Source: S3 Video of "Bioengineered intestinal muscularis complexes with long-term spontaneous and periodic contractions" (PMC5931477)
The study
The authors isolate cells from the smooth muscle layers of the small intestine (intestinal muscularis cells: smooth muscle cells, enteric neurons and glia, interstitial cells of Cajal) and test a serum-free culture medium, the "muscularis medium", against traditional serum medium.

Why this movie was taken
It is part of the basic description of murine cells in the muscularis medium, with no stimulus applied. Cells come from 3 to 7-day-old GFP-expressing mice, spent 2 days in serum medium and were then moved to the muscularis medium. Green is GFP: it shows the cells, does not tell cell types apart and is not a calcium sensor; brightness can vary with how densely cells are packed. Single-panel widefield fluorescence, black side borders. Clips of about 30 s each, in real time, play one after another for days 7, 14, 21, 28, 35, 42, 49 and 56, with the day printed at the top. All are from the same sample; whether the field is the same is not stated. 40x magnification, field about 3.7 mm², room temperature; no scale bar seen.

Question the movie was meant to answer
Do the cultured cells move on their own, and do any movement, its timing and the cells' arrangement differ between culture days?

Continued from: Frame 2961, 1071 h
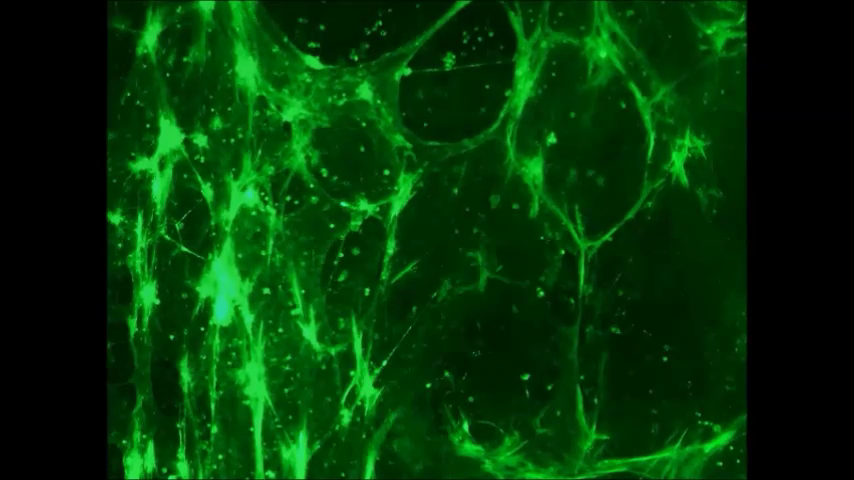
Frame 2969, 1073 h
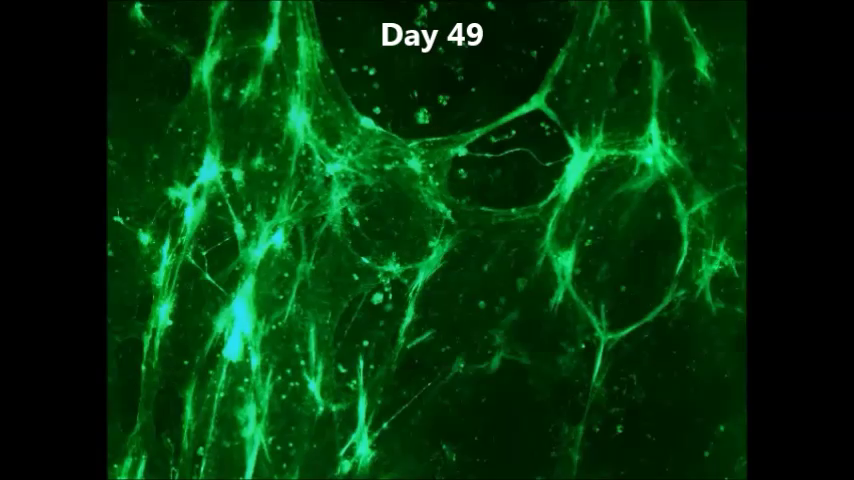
The muscularis mesh has survived another week with its layout nearly intact. At day 49 the opening with its crossing filament, the neighbouring ring, the V-junction, the detached star-shaped group and the clump-bearing cords all persist. They are shifted and turned together, which points to placement of the dish rather than migration. Even the thin branched process between two parallel cords remains, so fine contacts, perhaps neurites, are stable too. The mesh around the opening has now kept its layout since day 35 despite continual pulling, probably because adhesions and matrix balance the cords' tension.

The opening is flatter than at the end of day 42: its upper node lies further inward and the filament is slack and wavy. The bordering cord and branched junction form compact knots joined by a taut bridge. This matches their earlier joint contraction, so the clip probably opens mid-shortening, although a shorter resting length or filament growth could look alike until they relax. The V-junction sits near its relaxed place, so any pull is not reaching it strongly. The opening's lower corner remains only faintly linked to the small cluster.

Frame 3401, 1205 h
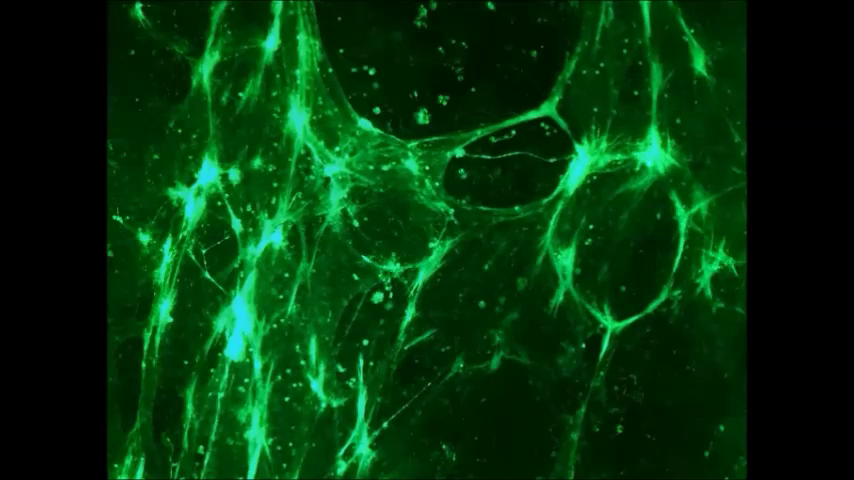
The cord and branched junction beat together throughout day 49, shortening and relaxing six times over roughly 29 seconds and starting a seventh as the stretch ends. Their contractions come every 4 to 5 seconds; at each one the cord knots up, the junction gathers at the same moment, and the upper node is pulled inward, flattening the opening. They relax partly between beats, so this is repeated phasic contraction rather than one sustained shortening.

The opening's far wall pulls the other way on some cycles. When its cluster gathers while the pair is relaxing, the near anchor withdraws and the filament becomes straight; when the pair contracts the filament buckles. Its slackness therefore reports the distance between its anchors, not growth, and the clip did open with the pair partly shortened.

The V-junction is pulled up about eight times, slightly more often than the pair beats. It starts out of step, passes through roughly half a cycle of offset, and ends rising together with the pair. That gradual drift suggests a pacemaker of its own with only weak coupling, because a purely passive link would keep a constant delay. The parallel cords move only a little and the star-shaped group stays in place, which excludes drift.

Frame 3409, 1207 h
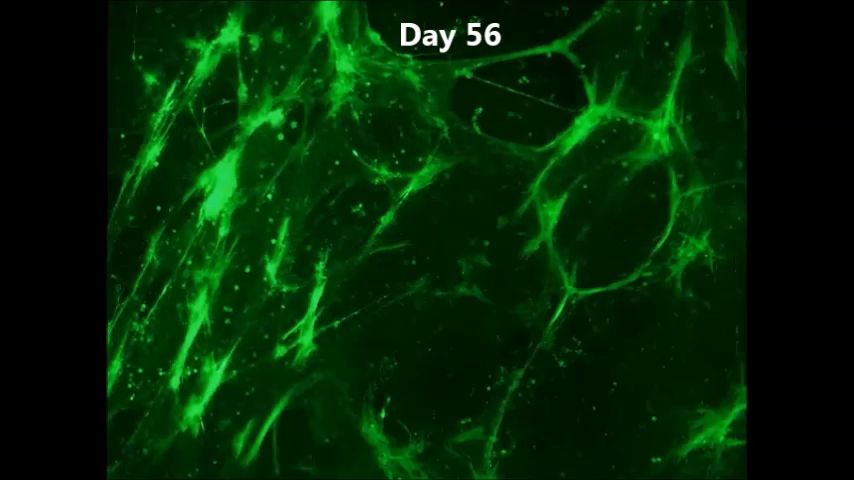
The muscularis mesh reaches day 56 with most of its anchorage intact, although one edge may be failing. The crossing filament, neighbouring ring, star-shaped group and clump-bearing cords persist, shifted and turned together as if the dish had been repositioned. Even the thin branched process between two cords and the fine strand from the forked cell below remain, so delicate contacts, possibly neurites, have lasted too.

The cord and branched junction are spread into longer, fibrous bodies, the opening is taller and its filament straight. This fits a relaxed pair, so the drawn-in shape at the end of day 49 was not permanent shortening.

The opening's lower strand now seems to end in a free, hooked tip instead of joining the far wall. Repeated pulling may have broken this already weakened corner, though dimmer GFP could hide a thin link. Recoil would confirm it. Whether the pair still contracts remains to be seen.

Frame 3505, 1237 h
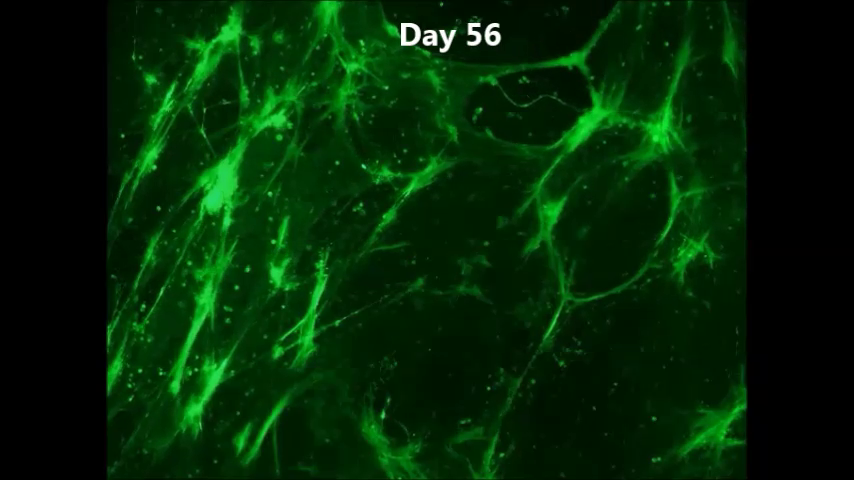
Two opposing muscle groups take turns to pull on the opening at day 56. Over roughly 6 seconds the fibrous cluster on the far side, above the neighbouring ring, starts compact with the filament straight, then splays. As it does, the cord and branched junction shorten together, the upper node is drawn well inward, the opening flattens and the filament buckles. The pair then relaxes while the far cluster gathers and pulls the filament nearly straight again, about 4.5 seconds after its first compact phase, and at the end the pair is shortening once more. The straight filament therefore reflects both a relaxed pair and a pulling cluster.

The pair that beat together in earlier weeks is still coupled. Alternation with the far cluster may help each side to re-extend the other, as opposing muscles do.

The hooked tip stays fixed while the strand slides away from it and returns, so it is probably a substrate-bound remnant, not a freshly recoiled end. The opening's rim still shifts as one, which weakens the case for rupture.

Among the parallel cords, a small cell gathers and the lower cord shortens at about the times the pair does, once in full and again at the end. Whether they share its trigger cannot be told from two beats.

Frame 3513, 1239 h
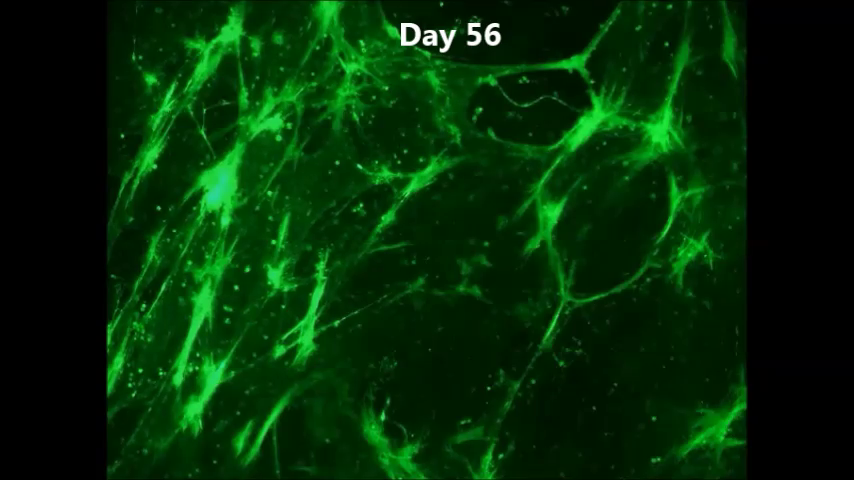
The parallel cords and the cord-junction pair beside the opening contract at nearly the same moment, while the opening's far cluster stays relaxed. Within about half a second the pair compacts further and the upper node stays drawn in, keeping the filament buckled. Among the parallel cords, the dense body's flank thickens, the small cell gathers, and the cord further down shortens as its lower tip draws up. Loose remnants between them stay fixed, so this is pulling along the cords' axis, not drift.

The dense region therefore contains contractile muscle or is bound tightly to it; neurons and glia could still be packed there. The speed suggests a phasic, calcium-triggered actomyosin pull rather than migration. Movement in neighbouring cords and in the pair at once could mean a shared trigger or two rhythms that happen to coincide, and one upstroke cannot separate these. The nearby forked cell hardly moves, so activity is still regional at day 56.

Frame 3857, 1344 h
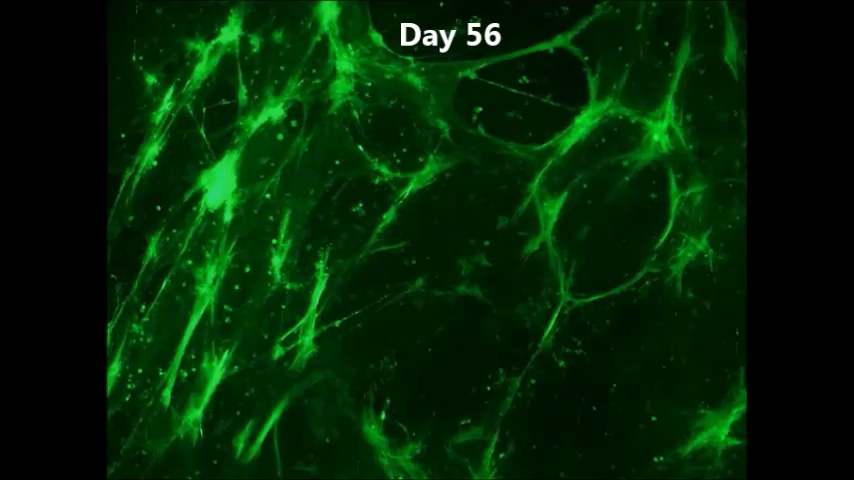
The opposing groups keep alternating to the end of day 56. Over roughly 23 seconds the cord and branched junction, shortened at the start, contract together about five more times, every 4.2 seconds or so, pulling the upper node inward and buckling the filament each time. Between these beats the pair spreads into fibres, the cluster across the opening gathers, at least on several cycles, and the filament straightens. Two muscle groups thus tighten and release the same opening in turn.

The strand's end slides back to the stationary hooked tip, supporting a substrate-bound remnant rather than a fresh tear.

The parallel cords run on a separate clock. The lower cord's tip draws up about six times, every 3.5 seconds or so, starting almost in step with the pair and drifting to roughly half a cycle away from it before falling quiet in the last few seconds. The coincidence seen at the start of this stretch was therefore probably chance, or a coupling too weak to hold. The V-junction is pulled up irregularly. The star-shaped group stays put, excluding drift.

Phasic muscle probably explains all this. Spontaneous contractility thus lasts eight weeks, regular within regions but not synchronised across the field; the pacemaker remains unidentified.

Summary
Dissociated muscularis cells rebuild a contractile tissue whose parts beat rhythmically without stimulus. At day 7 small groups sit across wide gaps, and one large cluster twitches three times, about 8 seconds apart. By day 14 cords beat throughout, the upper chain every 3.3 seconds, the lower group and a separate cell every 5 to 6. At day 21 the holed cluster beats every 4 seconds, unrelated to the branched cord joined to it. At day 28 a whole cord trunk shortens as a unit every 3 seconds. From day 35 to day 56 a mesh around one recognisable opening keeps much of its layout while the bordering cord and branched junction contract together, every 4 to 5 seconds at days 35, 49 and 56, and the opposite wall pulls in between.

Shortening often takes under a second and relaxation longer, which fits phasic smooth muscle: calcium-triggered actomyosin force, then slower calcium removal and myosin dephosphorylation. That mechanism is known from other work; GFP shows neither calcium nor cell type. Pacing by interstitial cells, neurons or the muscle itself remains possible.

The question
Yes, the cells move on their own: repeated, reversible shortening appears in every clip from day 7 to day 56, while loose remnants stay put. In the companion serum-medium movie, from the same animals, no clip shows rhythmic movement. Arrangement differs, from separate groups (168 h) to cords (307–758 h) to a mesh (761 h) that stays largely stable to day 56 (1344 h). Timing differs mainly between day 7, with few, slow, local twitches (188–297 h), and all later days, with widespread beats 3 to 7 seconds apart. After day 14 there is no steady rise or fall in rate; different groups in one field differ as much as different days do. Coordination covers a whole trunk at day 28 and a stable pair from day 35, but never the whole field. Times assume about 15 frames per second (clips of about 30 s). One sample and changing fields limit comparison between days.

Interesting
1. The cord and branched junction beside the opening contract together at days 35, 42, 49 and 56, so they may form a coupled unit lasting at least three weeks. Joint shortening is well supported; its cause is not. In chick gut organoids gap-junction blockers left the beating and most synchrony intact, whereas blocking myosin abolished the calcium rhythm (PMC12373395), so coupling by pull deserves a test here. Cutting the link, or calcium imaging under blebbistatin and under gap-junction block, would separate these.

2. Neighbouring units skip beats or drift past one another. The day 28 side branch misses some trunk beats, the day 42 cord joins only some of the junction's beats, and the day 49 V-junction and day 56 parallel cords slide in and out of step with the pair. Several weakly coupled pacemakers would explain this; the drift is clear, the pacemakers are inferred. Longer recordings with KIT-positive cells labelled, plus tetrodotoxin, would test it.

3. At days 35, 49 and 56 the far wall and the cord-junction pair pull the opening in opposite directions, largely in turn, tightening and slackening its filament. One group's contraction may help re-extend, or even trigger, the other. The alternation is fairly clear; an effect on timing is a guess. Laser ablation of one group while tracking the other's length and calcium would test it.

